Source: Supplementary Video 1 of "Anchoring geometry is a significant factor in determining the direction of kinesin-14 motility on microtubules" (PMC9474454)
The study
The authors test in vitro, with purified proteins, whether the end by which a single-headed kinesin-14 is anchored affects its motility on microtubules.

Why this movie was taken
It is the basic gliding assay. Motors are fixed to a streptavidin-coated glass surface by a biotinylated tag (BP), and taxol-stabilised pig-brain microtubules lie on them with ATP. Microtubules carry Cy5 (shown in grey) and are polarity-marked: a bright short segment marks the minus end, a dim long segment the plus end; − and + labels mark these ends. Because the motors are fixed, a microtubule glides opposite to the direction in which the motors walk. Eight panels. Top row, N-terminal anchor: Ncd325 (a, fly), Kar363 (c, budding yeast), KlpA398 (e, Aspergillus), NcdRan14 (g, Ncd with 14 random residues between neck-helix and catalytic core). Bottom row, C-terminal anchor: the same motors (b, d, f, h). Playback lasts 5 s; speed-up is printed under each panel (×10 to ×400), so real time differs between panels. Scale bar length not stated in the available text.

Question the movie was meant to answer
In each panel, does the microtubule glide, and which end leads?

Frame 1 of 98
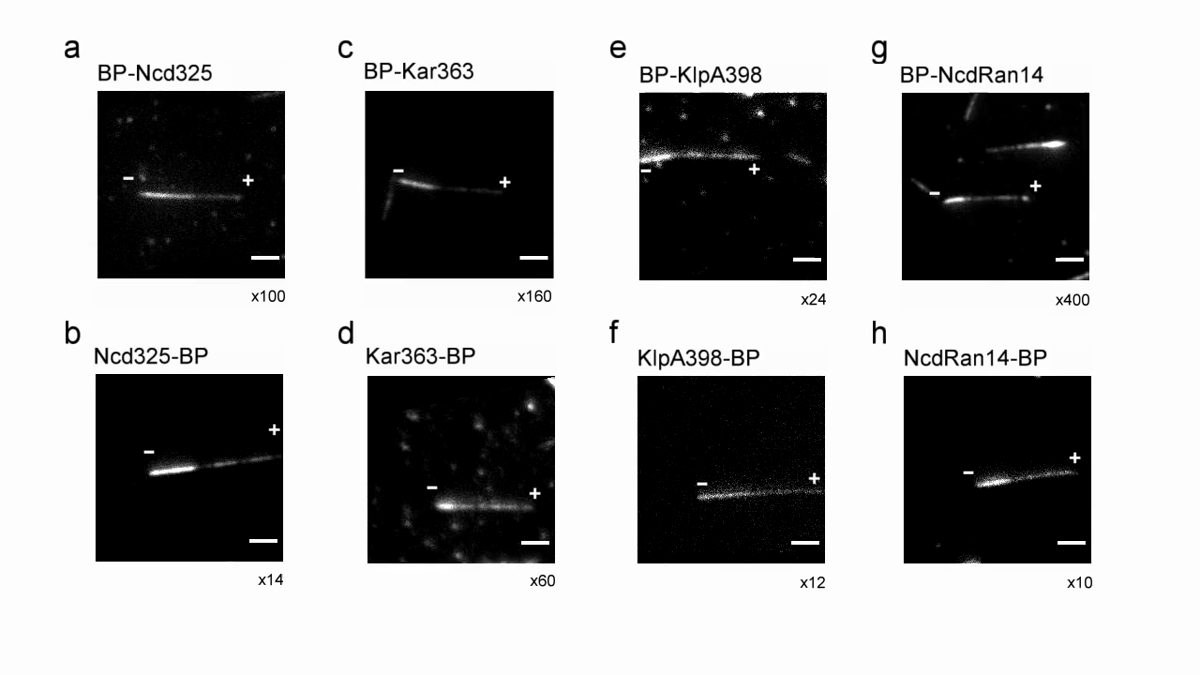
Each panel holds a team of purified single-headed kinesin-14 motors, fixed to the glass, beneath a stabilised microtubule. The motor core binds tubulin and hydrolyses ATP. In native kinesin-14s, the neck-helix at the core's N-terminal side is thought to swing like a lever toward the microtubule's minus end, and mutating the head-neck junction is known to turn the motor plus-end-directed (PMC2922096). One head cannot walk hand over hand, so sustained gliding probably needs many heads taking turns to hold and push. Fixed minus-end-directed motors should drive the filament plus end first; if the minus end leads, the motors are working toward the plus end.

The top-row motors pull through the neck, roughly as in the cell. The bottom-row motors are held from the C-terminal side of the core, leaving the neck free of load. In NcdRan14, the random insert should uncouple the neck from the core, testing whether that link sets direction.

The labelled microtubules lie along the surface, as expected if motors hold them at several points; only Kar363-BP's field is slightly out of focus. Their bright minus-end segments are mostly distinct, but KlpA398-BP's grades gently into the dim part, so its polarity rests more on the label. BP-KlpA398's minus end meets the border of its field. One frame cannot show gliding, and the differing speed-ups (×400 for BP-NcdRan14, ×10 for NcdRan14-BP) mean on-screen speeds will not compare directly.

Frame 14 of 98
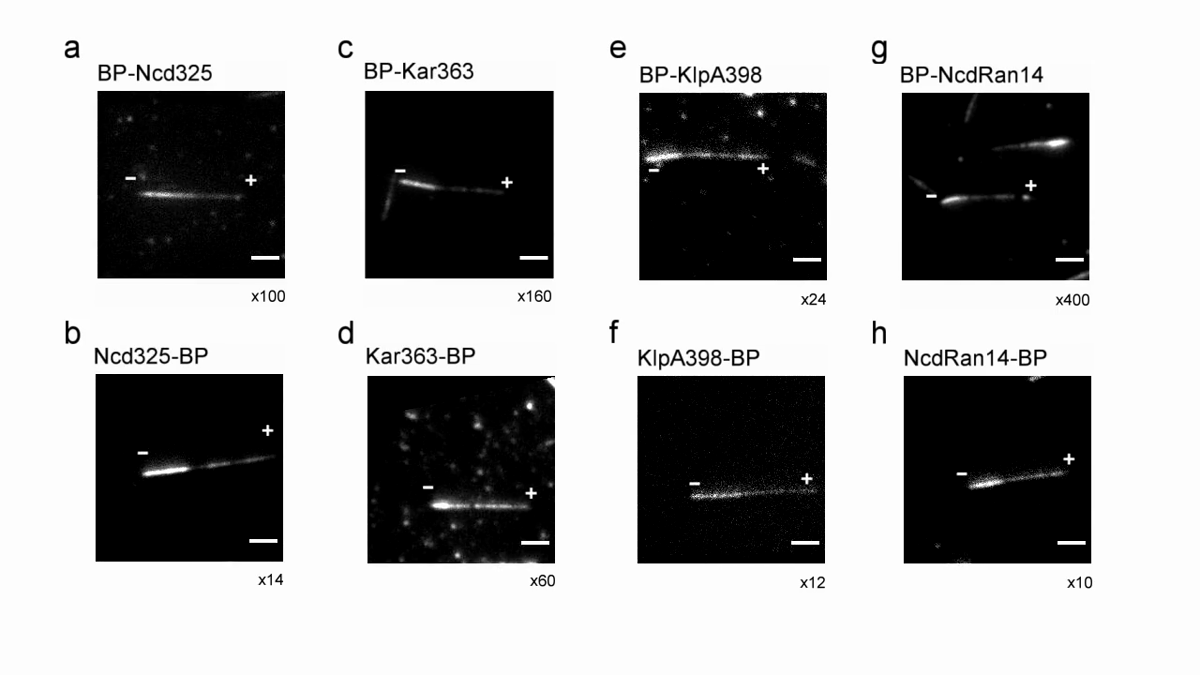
The motor teams now drive their microtubules, and the direction depends on the anchor. With C-terminal anchors, all four microtubules (Ncd325-BP, Kar363-BP, KlpA398-BP, NcdRan14-BP) creep minus end first, so these motors are working toward the plus end. With N-terminal anchors, BP-KlpA398 clearly sends its microtubule plus end first, as minus-end-directed motors should. BP-Ncd325 and BP-Kar363 appear to do the same, but their shifts are still barely measurable.

BP-NcdRan14 is the exception, slipping slowly minus end first. Its unlabelled neighbour lies the other way round and also advances with its bright end leading, which argues against drift or flow. This fits the neck lever being needed for minus-end motion, with the core itself probably biased toward the plus end.

The interval spans about 7 s in NcdRan14-BP but over 4 min in BP-NcdRan14. If the scale bars match, N-terminal anchoring makes this same protein far slower. The random insert may transmit force poorly, but it cannot be the whole cause, because BP-Ncd325, which lacks it, is also very slow.

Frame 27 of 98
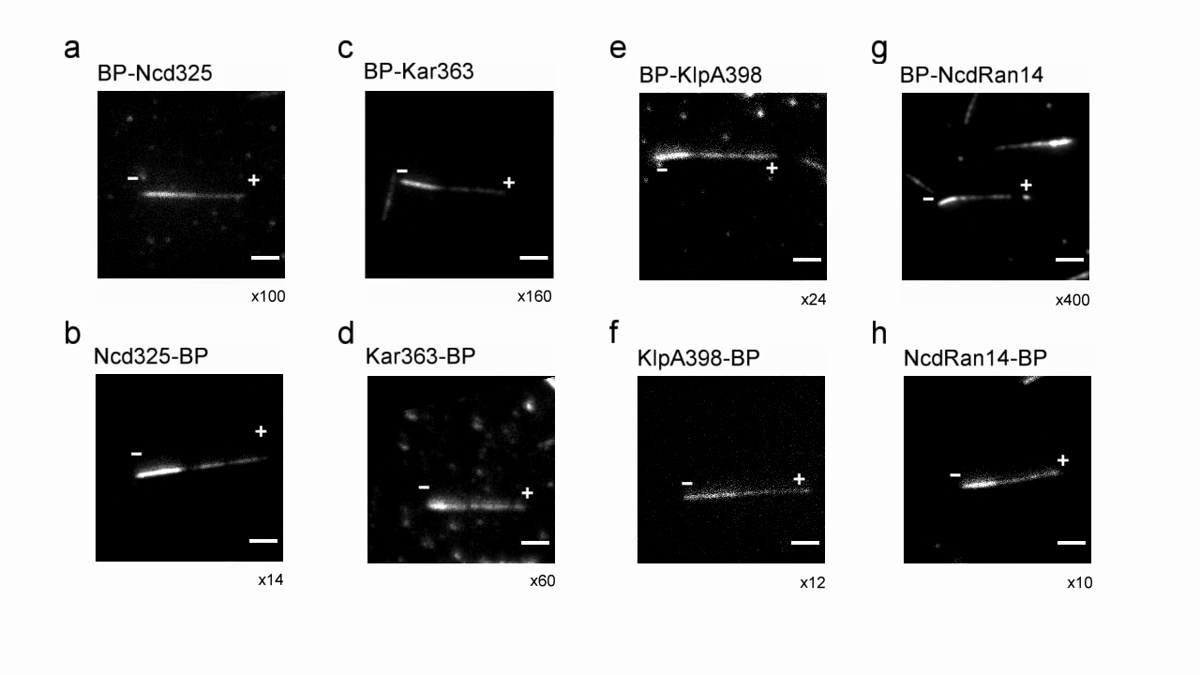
The N-terminally anchored Ncd325 and Kar363 teams now show the native direction: BP-Ncd325's microtubule inches plus end first past stationary background spots, and both ends of BP-Kar363's shift the same way relative to an unmoving neighbouring filament, so these motors work toward the minus end, though BP-Kar363's shift is still very small. BP-KlpA398 continues the same way far faster. The four C-terminally anchored teams still drive the minus end forward without pausing or reversing, and BP-NcdRan14's microtubule and its oppositely oriented neighbour both keep leading with their minus ends. Two further filaments in that field, polarity unreadable, also slide along their own axes in other directions, which flow or drift cannot explain.

If the scale bars match, correcting for playback makes Ncd325 so far some thirty times faster when held by its C-terminus, but KlpA398 only about one and a half times. NcdRan14-BP glides at least as fast as Ncd325-BP, so the random insert spares plus-end-directed motion. That supports the core generating this motion without an intact neck link. In BP-NcdRan14 the core probably pulls through a floppy tether, keeping its plus-end bias, though its slowness may owe as much to the N-terminal anchor as to the insert.

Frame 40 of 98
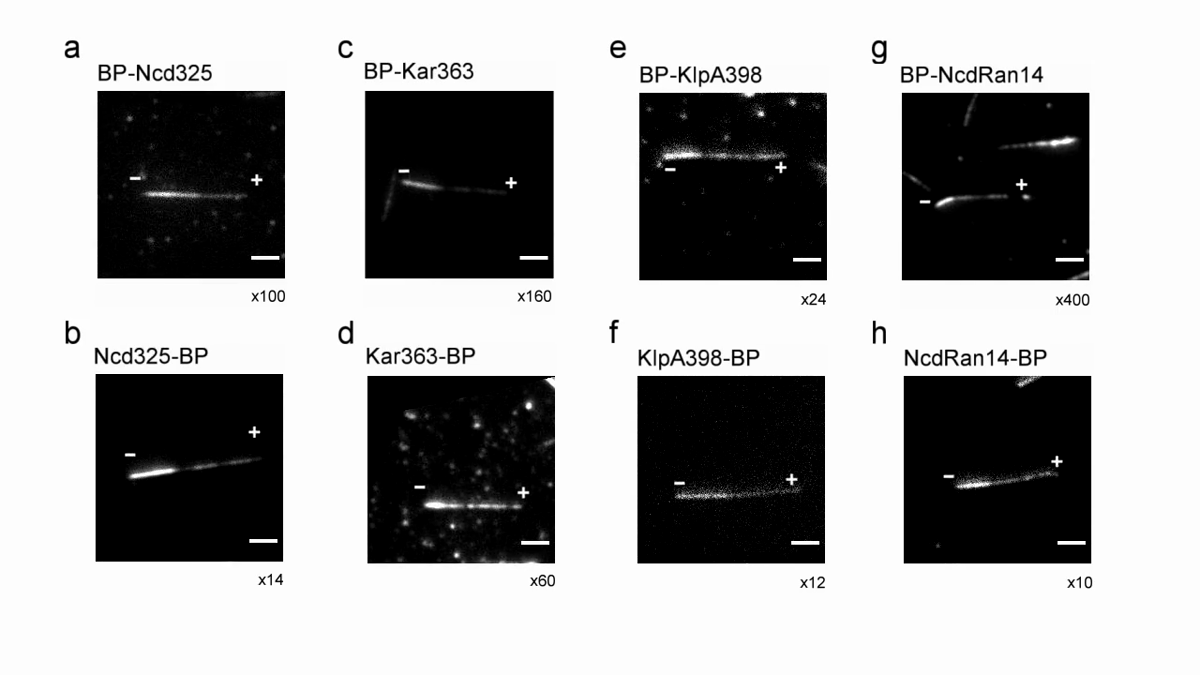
The motor teams keep their directions, and each microtubule moves as a whole: its front and rear shift together with no visible change in length. This is transport of a stabilised filament, since growth at one end and shrinkage at the other would move the ends without carrying the bright minus-end segment along. In BP-Kar363, both ends and the bright-dim boundary creep plus end first together, a tiny but consistent shift. BP-NcdRan14's microtubule draws its plus end away from a stationary spot, while its leading minus-end segment now points obliquely to the rest of the filament.

If the scale bars match, C-terminal anchoring now looks about 1.7-fold faster for KlpA398. The gain is roughly sevenfold for Kar363, thirtyfold for Ncd325 and seventyfold for NcdRan14, though the slow displacements are only approximate. Anchor position therefore affects both speed and direction, to a degree that depends on the motor. KlpA398's neck probably converts ATP turnover into minus-end motion most effectively, but different numbers of active motors on the glass could also contribute.

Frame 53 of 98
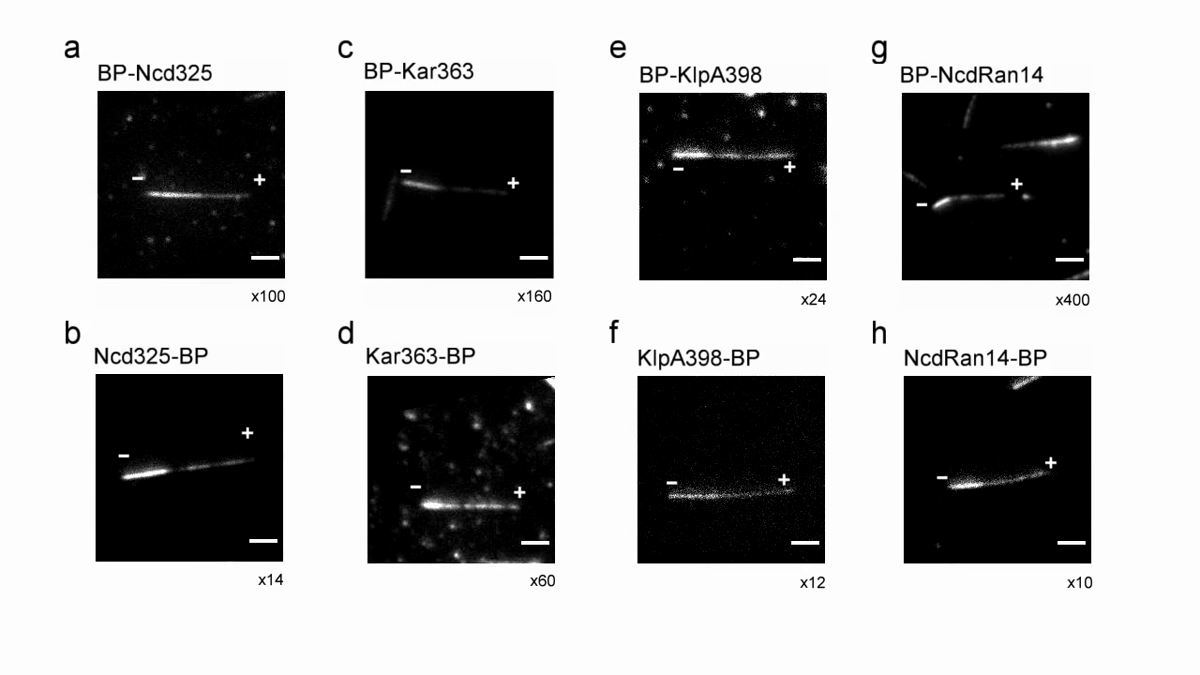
The motor teams keep working in their established directions, with no reversal or detachment and no stall long enough to see. Each anchor therefore seems to set a stable mode of force production. BP-Kar363 is still slowest to convince, but its microtubule's minus end edges away from a neighbouring filament that hardly moves, supporting slow plus-end-first gliding. KlpA398 moves well on either anchor, in opposite directions.

In NcdRan14-BP, a second microtubule enters farther into view; only a uniformly bright stretch of it is visible, so its polarity cannot be read. The labelled filament slides along a slightly curved path that stays put on the glass. In BP-NcdRan14, the labelled microtubule and its oppositely oriented neighbour advance by similar small amounts, again favouring polarity-dependent drive over drift.

BP-NcdRan14's filament is now clearly bent near its leading minus end, although it began almost straight. The bend therefore arose during gliding: motors ahead probably took hold of the leading tip at an angle to the rest, and the filament is being drawn round after it.

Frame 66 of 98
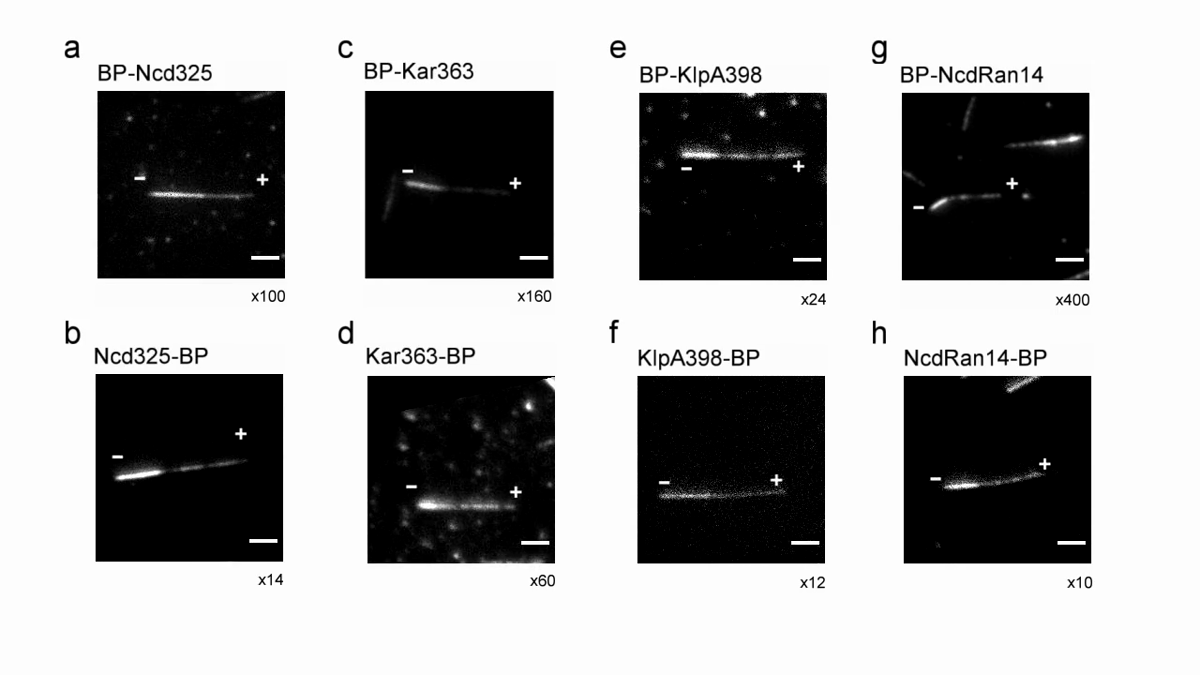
The motor teams sustain the same directions, but not all hold a constant pace. BP-Ncd325's microtubule now makes its fastest plus-end-first advance so far, about four times its first, barely measurable step, and BP-Kar363 also gains a little, though it stays near the measurement limit. In NcdRan14-BP the labelled microtubule slows to roughly two-thirds of its earlier pace, while a second filament in the same field keeps its speed and a third appears at the edge. ATP is therefore unlikely to be limiting; the local number or state of attached heads probably sets each filament's pace. All four C-terminally anchored motors and BP-NcdRan14 still drive minus ends forward.

In BP-NcdRan14, the microtubule's leading tip advances obliquely, along the slant of its bent minus-end segment, while the trailing plus end draws further from the stationary spot. The bend stays where it was on the glass as the filament passes through it. This fits surface motors pulling the filament along its own axis, with the tip setting the path. Its oppositely oriented neighbour also creeps bright end first. Both filaments blur together briefly and then sharpen, so this is a loss of focus rather than detachment.

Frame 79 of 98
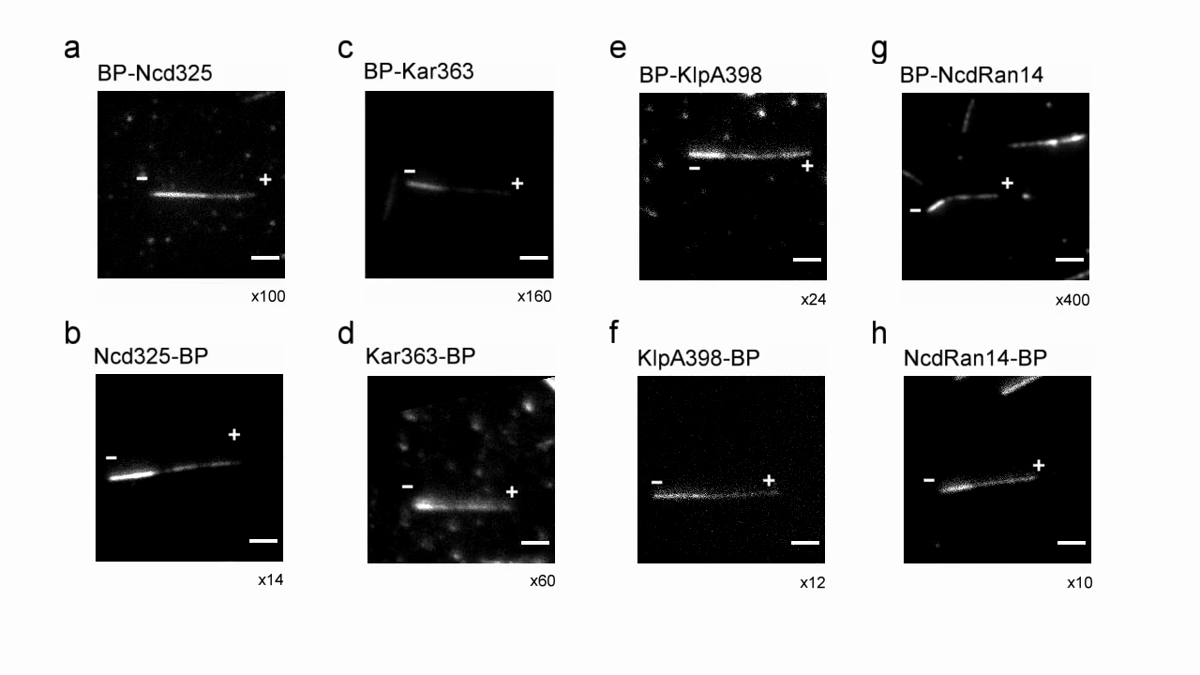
The motor teams hold their directions, and the main event is in NcdRan14-BP. There the labelled microtubule had been sliding along a fixed, gently curved path; now its leading tip nearly stops for about 3 s, and within a few seconds both ends swing to the same side while the middle stays in place. The filament straightens, its minus-end segment goes from almost level to slanted, and the tip then starts forward again. This looks like a bent filament springing straight about a firmly held middle, probably because heads gripping its ends let go, rather than a new turn steered by the tip. A resisting grip near one end could also explain the preceding slowdown. The other filaments in that field keep moving, so the pause is local and not a loss of ATP.

BP-NcdRan14's tip again slides along its own slant, and its straight rear follows without moving sideways, so the path is held by motors on the glass and the bend is not carried along.

KlpA398 again drives opposite ends forward, nearly twice as fast from the C-terminal anchor. BP-Ncd325 still inches plus end first; BP-Kar363's advance stays near the limit. Kar363-BP's filament broadens along with its background spots, so this is defocus, and its minus end still leads.

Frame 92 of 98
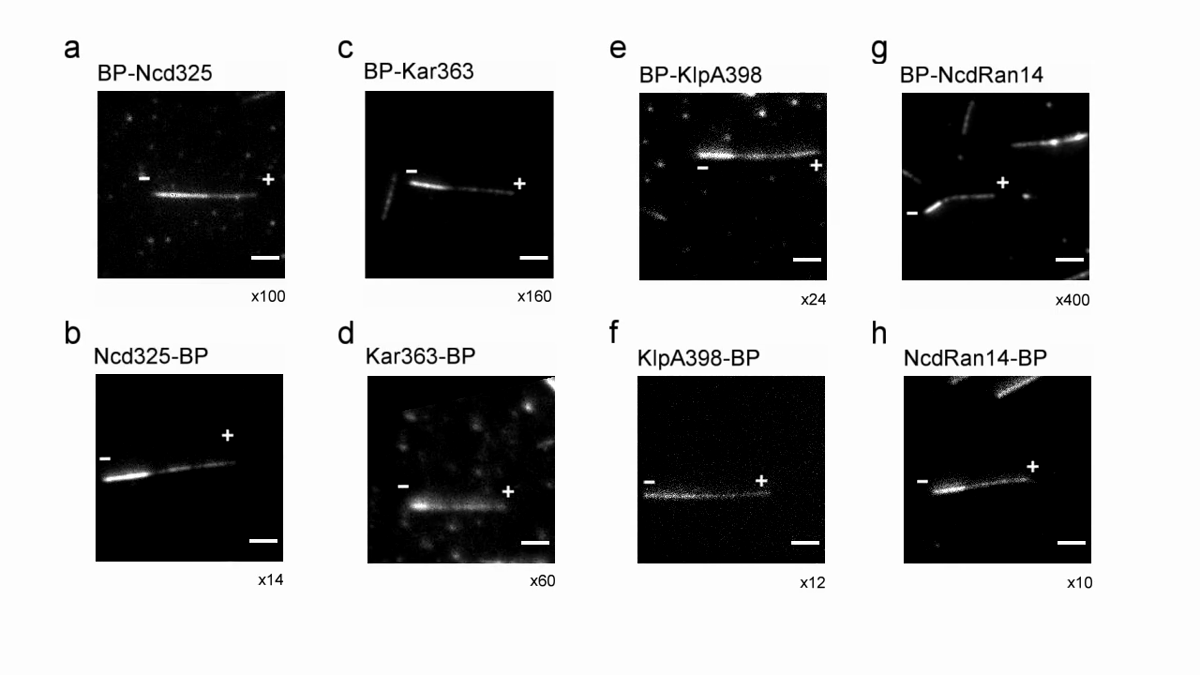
The motor teams close the movie as they began, each anchor holding its direction. BP-Kar363 gives its best evidence yet: as the filament comes back into focus, both of its ends have shifted slightly plus end first, away from the nearly stationary neighbour. Refocusing alone would draw the two ends inward in opposite directions, so slow minus-end-directed work by the motors is the better reading.

KlpA398 again drives opposite ends forward, about twice as fast from the C-terminal anchor if the scale bars match. BP-NcdRan14's microtubule and its oppositely oriented neighbour still creep minus end first. In NcdRan14-BP the microtubule is back at its earlier speed. Its leading tip does not return to the old line but runs on beside it, with only a slight levelling, so the straightening gave the front a new, parallel path; motors have probably recaptured the tip there.

Together, the panels suggest that minus-end motion needs the neck both loaded and properly joined to the core. Otherwise the core probably expresses a plus-end bias, though the movie does not show the structural change behind it.

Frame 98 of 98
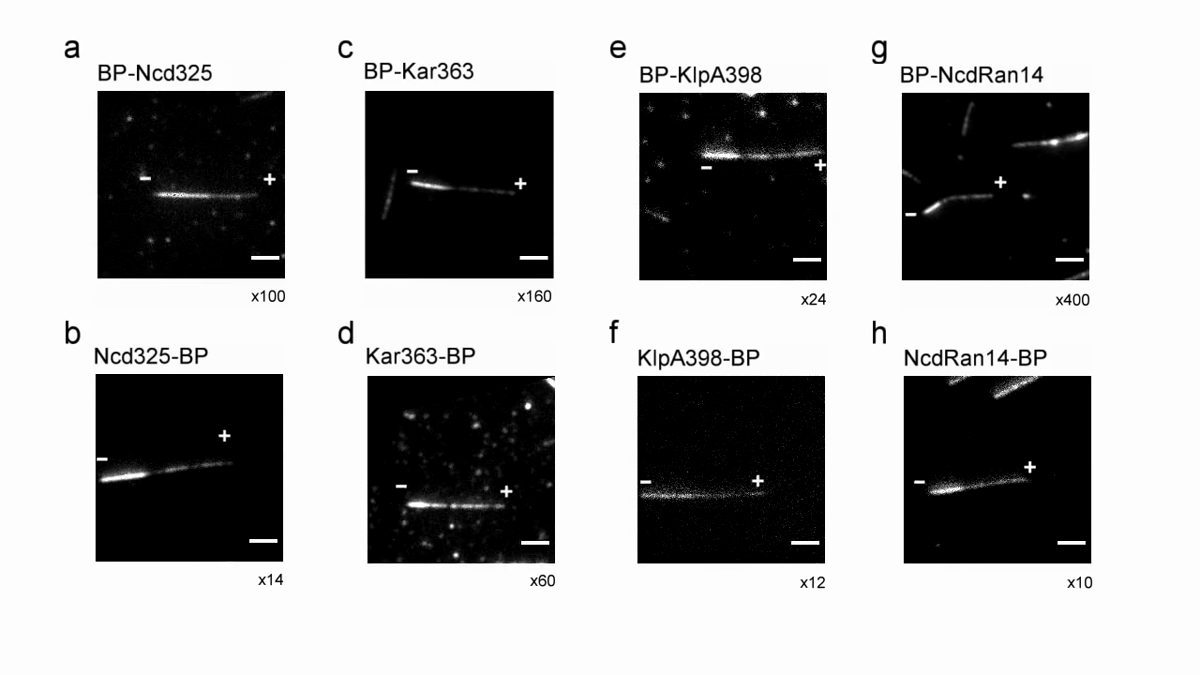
The motor teams end the movie without any change of direction. Over this short interval, displacement is clearest for Ncd325-BP, KlpA398-BP and NcdRan14-BP, whose microtubules slip minus end first, and for BP-KlpA398, whose plus end leads to the edge of its field. BP-NcdRan14's filament moves very slightly minus end first over about two minutes of real time. The shifts in BP-Ncd325 and BP-Kar363 are too small to judge here, so their plus-end-first gliding rests on the longer record.

Kar363-BP's filament and background spots sharpen together abruptly, which confirms that the earlier blur was defocus: the microtubule stayed on its motors and kept its length.

The direction reverses with anchor position for all three wild-type motors but not for NcdRan14. The core can thus drive plus-end motion from either anchor, whereas minus-end motion probably requires force to pass through an intact neck–core joint. Gliding alone cannot show whether the neck's swing produces that force.

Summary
Single-headed kinesin-14 motors, fixed to glass, probably act as teams: each head binds the microtubule, uses ATP and lets go while others hold it. The anchoring end decides how a head's shape change becomes movement. No panel shows reversal, detachment or length change, but pace was not constant everywhere: BP-Ncd325 and BP-Kar363 began slowest and sped up, and NcdRan14-BP slowed, nearly paused and recovered.

C-terminally anchored teams drove minus ends forward throughout, over about 70 s (Ncd325-BP), 5 min (Kar363-BP), 60 s (KlpA398-BP) and 50 s (NcdRan14-BP) of real time. N-terminally anchored wild-type teams drove plus ends forward: BP-KlpA398 covered roughly half its microtubule's length in 2 min, whereas BP-Ncd325 and BP-Kar363 crept about a seventh and an eighth of theirs in 8 and 13 min. BP-NcdRan14 crept minus end first by about a third of its length in 33 min.

From other work, the neck is thought to swing toward the minus end, and mutating the head-neck junction makes kinesin-14 plus-end-directed (PMC2922096). Minus-end motion here probably needs that neck both loaded and properly joined to the core; otherwise a plus-end bias of the core emerges. One candidate source is the core's C-terminal tail, which can dock like the neck linker of plus-end kinesins (PMC2906495); this movie cannot test it.

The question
All eight labelled microtubules glide. The plus end leads in BP-Ncd325, BP-Kar363 and BP-KlpA398, so these motors work toward the minus end. The minus end leads in all four C-terminally anchored panels and in BP-NcdRan14, so these motors work toward the plus end. Background spots move far less than the filaments, and in BP-NcdRan14 four filaments slide along their own axes in different directions, so drift or flow is not the cause.

The movie answers this clearly for most panels. Frames 1 to 27 suffice for BP-KlpA398, Ncd325-BP, Kar363-BP, KlpA398-BP and NcdRan14-BP. BP-Ncd325 and BP-NcdRan14 are secure over frames 1 to 98. BP-Kar363 is the weakest: its shift is small and partly defocused, but both ends and the bright-dim boundary move together against a still neighbour. Each panel follows essentially one filament, and the movie does not show the mechanism. The paper's quantum-dot movie marks Kar363-BP and KlpA398-BP as not determined, so the plus-end direction of those two rests on gliding.

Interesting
1. Anchor position changes speed unequally. If scale bars match, C-terminal anchoring is about 1.7-fold faster for KlpA398, five- to sixfold for Kar363, at least twentyfold for Ncd325 and about seventyfold for NcdRan14. Because wild-type Ncd shows a large gap too, the N-terminal anchor itself, not only the insert, probably slows BP-NcdRan14. NcdRan14-BP is about 1.3-fold faster than Ncd325-BP, from single filaments. Motor density may contribute. Confidence is moderate for the ranking. Test: density-controlled gliding, neck swaps and inserts of several lengths.

2. In BP-NcdRan14, the filament began almost straight, its tip headed off obliquely, and the rest followed round a bend that stayed in place on the glass (frames 14 to 98). The tip therefore sets a path that motors hold for the rest. Confidence is high that the bend is not carried along. Test: speckle-labelled microtubules, checking that speckles pass through the bend.

3. In NcdRan14-BP, the microtubule slowed, nearly stopped, then straightened about a fixed middle as both ends swung to one side, and glided on at its earlier speed (frames 53 to 92). Heads gripping the ends probably let go and released stored bending. Confidence is high for the event, low for the cause. Test: vary motor density and look for pauses that end in sideways release.

